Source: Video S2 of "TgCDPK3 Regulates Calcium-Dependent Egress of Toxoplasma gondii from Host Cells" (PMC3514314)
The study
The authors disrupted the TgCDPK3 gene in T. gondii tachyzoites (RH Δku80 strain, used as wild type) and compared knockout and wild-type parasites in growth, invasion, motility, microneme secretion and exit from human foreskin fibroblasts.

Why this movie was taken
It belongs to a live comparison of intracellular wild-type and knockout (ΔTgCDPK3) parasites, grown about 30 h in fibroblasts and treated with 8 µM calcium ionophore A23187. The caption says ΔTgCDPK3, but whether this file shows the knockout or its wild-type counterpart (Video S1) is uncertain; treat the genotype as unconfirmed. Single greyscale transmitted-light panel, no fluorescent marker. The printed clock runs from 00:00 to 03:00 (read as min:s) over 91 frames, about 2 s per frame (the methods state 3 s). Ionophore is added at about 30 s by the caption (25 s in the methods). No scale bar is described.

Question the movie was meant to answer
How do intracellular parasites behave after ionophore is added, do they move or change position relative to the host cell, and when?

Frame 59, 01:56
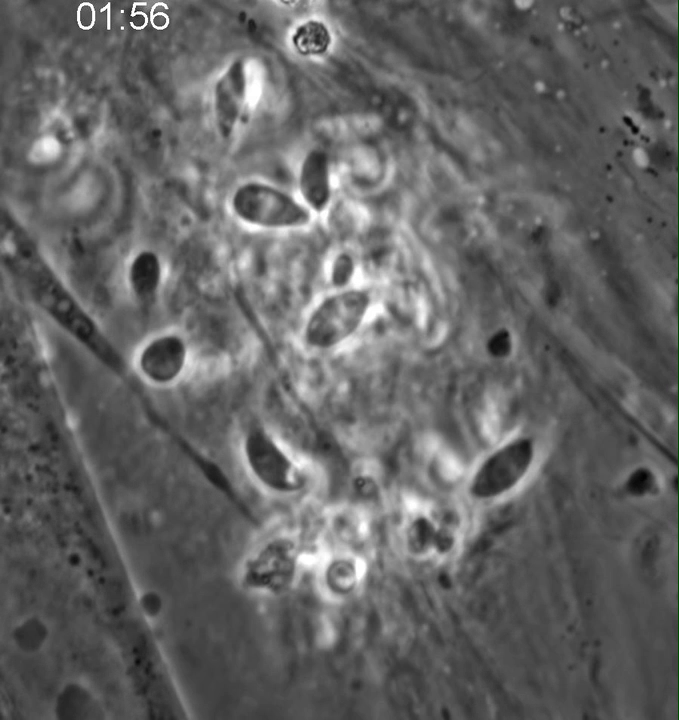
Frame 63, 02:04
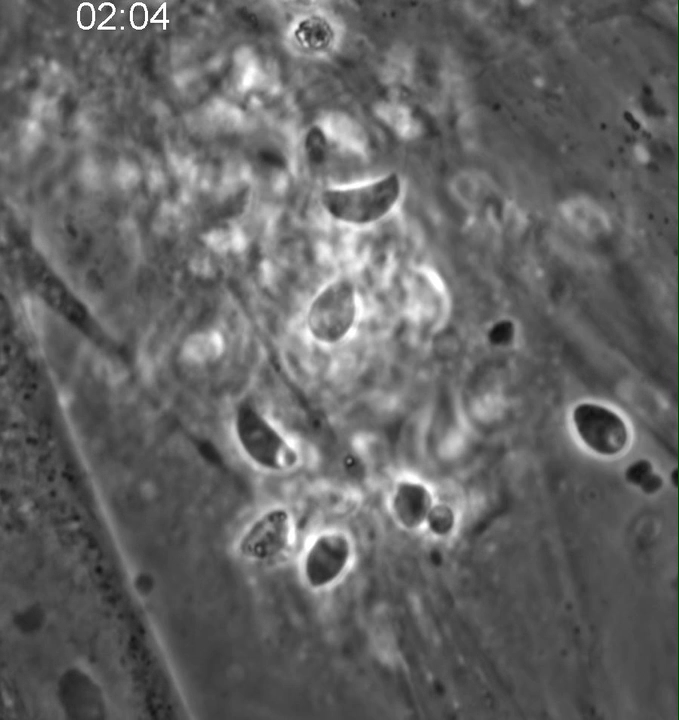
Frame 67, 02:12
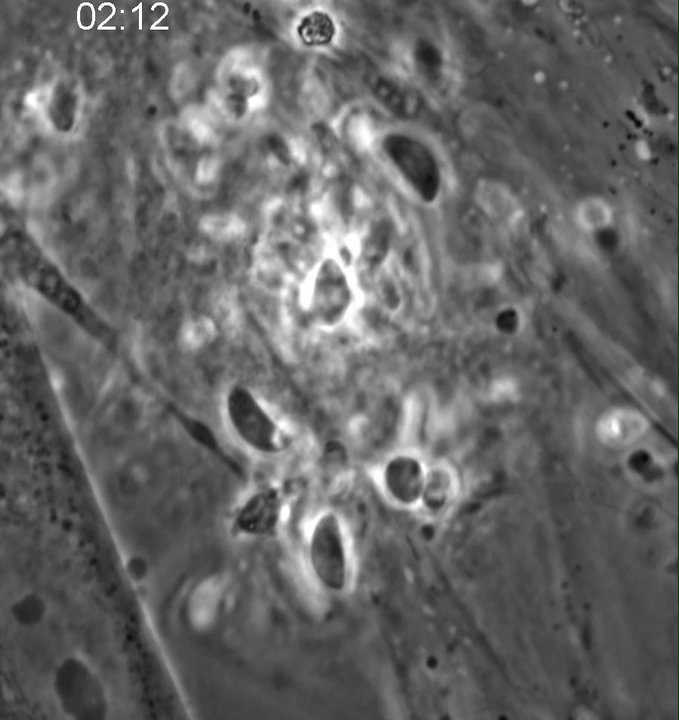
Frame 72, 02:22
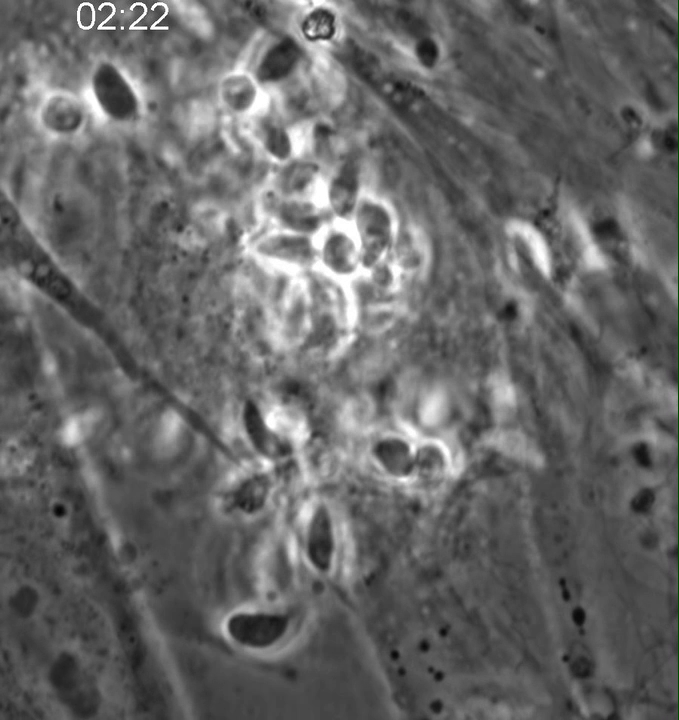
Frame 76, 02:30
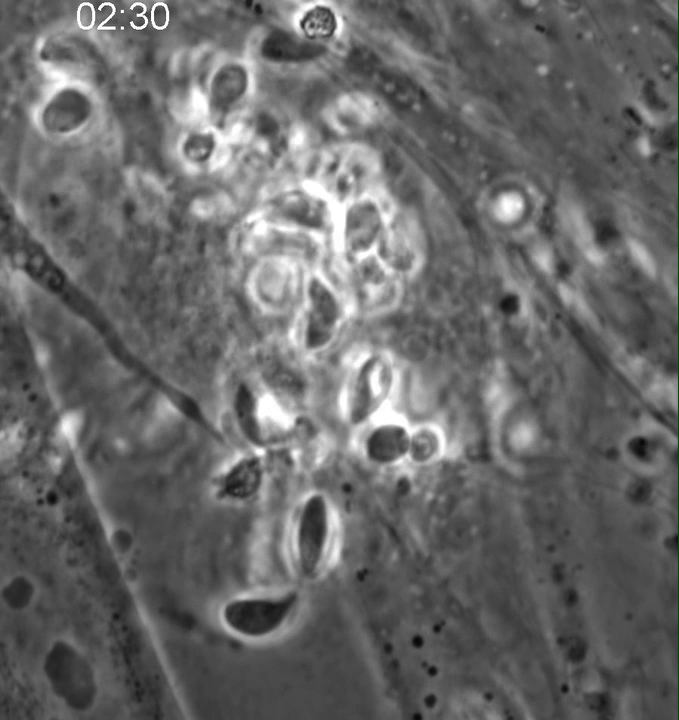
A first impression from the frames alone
The host sheet is drawn toward the emptied vacuoles only after egress begins. Frames: from about 01:56 the granular body and lower parasites move toward the old clusters, by more than two parasite lengths relative to distant cells by 03:00, and a smooth area opens behind. A neighbour's probable nucleus is also drawn. Far structures move much less. Knowledge: ionophore can activate fibroblast actomyosin directly, but it reaches all cells, whereas this motion is local and late. Inference: rupture of the infected cell may release pre-stress or trigger wound-like contraction that pulls neighbours and stalled parasites.

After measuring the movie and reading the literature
Fibroblast sheet shortens around the time parasites escape
About a minute after a calcium-raising drug, around the time parasites break out, one patch of host cells slides and shortens along one direction by up to three parasite lengths, but the movement does not point at the emptied vacuoles, starts in cells to the side seconds before any parasite is seen outside, and a weaker, later shift occurs in one of two other drug-treated dishes where parasites stay inside.

The tests that would settle the cause, ionophore on uninfected fibroblasts, egress without ionophore and myosin inhibition, were not filmed. What follows separates what is seen from what is guessed.

The first reader saw the host sheet drawn toward emptied vacuoles after parasites began leaving. The movement is real in this one field. From 01:28 to 03:00 the granular body below the clusters travels about 195 px and structures in the left neighbour about 100-200 px, while the top of the field moves about 30 px. Parasites are about 55 px long, so the relative shift is close to three parasite lengths. Stage drift cannot produce such differences.

It is not a pull toward the vacuoles. Features above, beside and below the clusters all move upward. Fits give about 8% shortening along the vertical in 44 s, about 4% widening, and a stationary point above the frame. The left neighbour moves as far as the infected cell.

Motion begins on the right. From 01:24 to 01:28 the lower right moves 4.3 px, the infected cell 1.7 and the left 0.2, against earlier windows of at most 1.8 px. Parasites are rearranging inside vacuoles, but none is visibly outside until 01:34-01:36. An unseen leak before then cannot be excluded.

Fig 3F labels this cell wild type and file S1's cell knockout: the files are swapped relative to their captions. In the knockout dish no parasite leaves, yet at 05:22-06:38 cells shift about 42 px relative to each other. The second non-egressing dish, S3, shows no comparable step, though its first minute is noisy. So an abrupt shift occurs without egress in 1 of 2 movies.

Several results favour a link with egress. In S6, relative displacement jumps from 3-5 px to 15-24 px once parasites leave, and there the surge follows the first exit. Shifts thus accompany egress in 2 of 2 egressing movies, and are later and smaller without it. Cytochalasin D movies show none after early settling (0 of 2), but that drug also stops egress, so they fit either view.

The best account remains contraction of the tensed host sheet under ionophore, passed on mechanically (about 50%; mechanism inferred). An egress-linked trigger is about 30%; the strict version, a local pull toward the vacuoles, at most 5%. I found no mention of host-sheet motion in the source text searched or in Figs 3, 4 and 5. The nearest opened paper concerns actin collapse in the infected cell of another parasite. This is probably an ordinary host response of low interest.

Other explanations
1. Egress-linked trigger (parasite activity, leak or rupture of the infected cell provokes or releases sheet tension), about 30%. For: timing in 2 of 2 egressing movies; sharp jump in S6. Against: fixed point not at vacuoles, right side first, infected cell lags; 1 of 2 non-egressing dishes also shifts. S4 shows vacuole leakage in wild type under cytochalasin D without a sheet shift, but actin is disrupted there, so it is not decisive. The strict form, a local pull toward the emptied vacuoles starting only after exit, is at most about 5%.
2. Pull or detachment from outside the frame unrelated to drug or parasites, about 15%. For: fixed point above the frame. Against: begins about 1 min after drug; frames 1-43 show only small drift.
3. Stage drift or focus artefact as whole account, about 3%: up to 30 px common motion could be drift, but differences exceed 100 px.
4. Parasite gliding dragging host cells, about 2%: features move where no parasite is present.

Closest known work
Nearest opened paper: PMC7763550 (passages). Same: host actin skeleton changes at parasite exit; cites a calpain cascade weakening the host skeleton. Different: Plasmodium liver stages, infected cell only, no ionophore-driven displacement of neighbours. PMC3514314 (source, passages and figures): same movies, parasite exit only. PMC8986705 (listing only, not opened): A23187-induced Neospora egress imaged in endothelial cells. PMC5854415 and PMC6284022 (listing only): host myosin in Chlamydia extrusion. Calcium-driven fibroblast contraction is established knowledge recalled, not verified: no search returned a paper measuring it in A23187-treated monolayers. What is left as new is only the timing and geometry of the shift in this one field.

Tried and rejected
Convergence on the vacuoles: rejected by affine fixed points. Pure drift: rejected by differential displacement. 'Only after exit': rejected for the right-hand cells of this movie, not for S6. One-pass tracking 45-91 left 7 points; replaced by shorter intervals and landmarks. Sequential tracking in S6 after frame 37 gave 0 points; replaced by direct matching with a backward check, then applied to S3-S6 alike. Two S1 trackings disagree on slow drift (nucleus total 71 vs 29 px in y), so only the 162-200 step, in both, is used. Local affine fits of S1 over that step give small strains (up to -0.017 per 30 s), so the S1 event is mostly relative shift of cells.

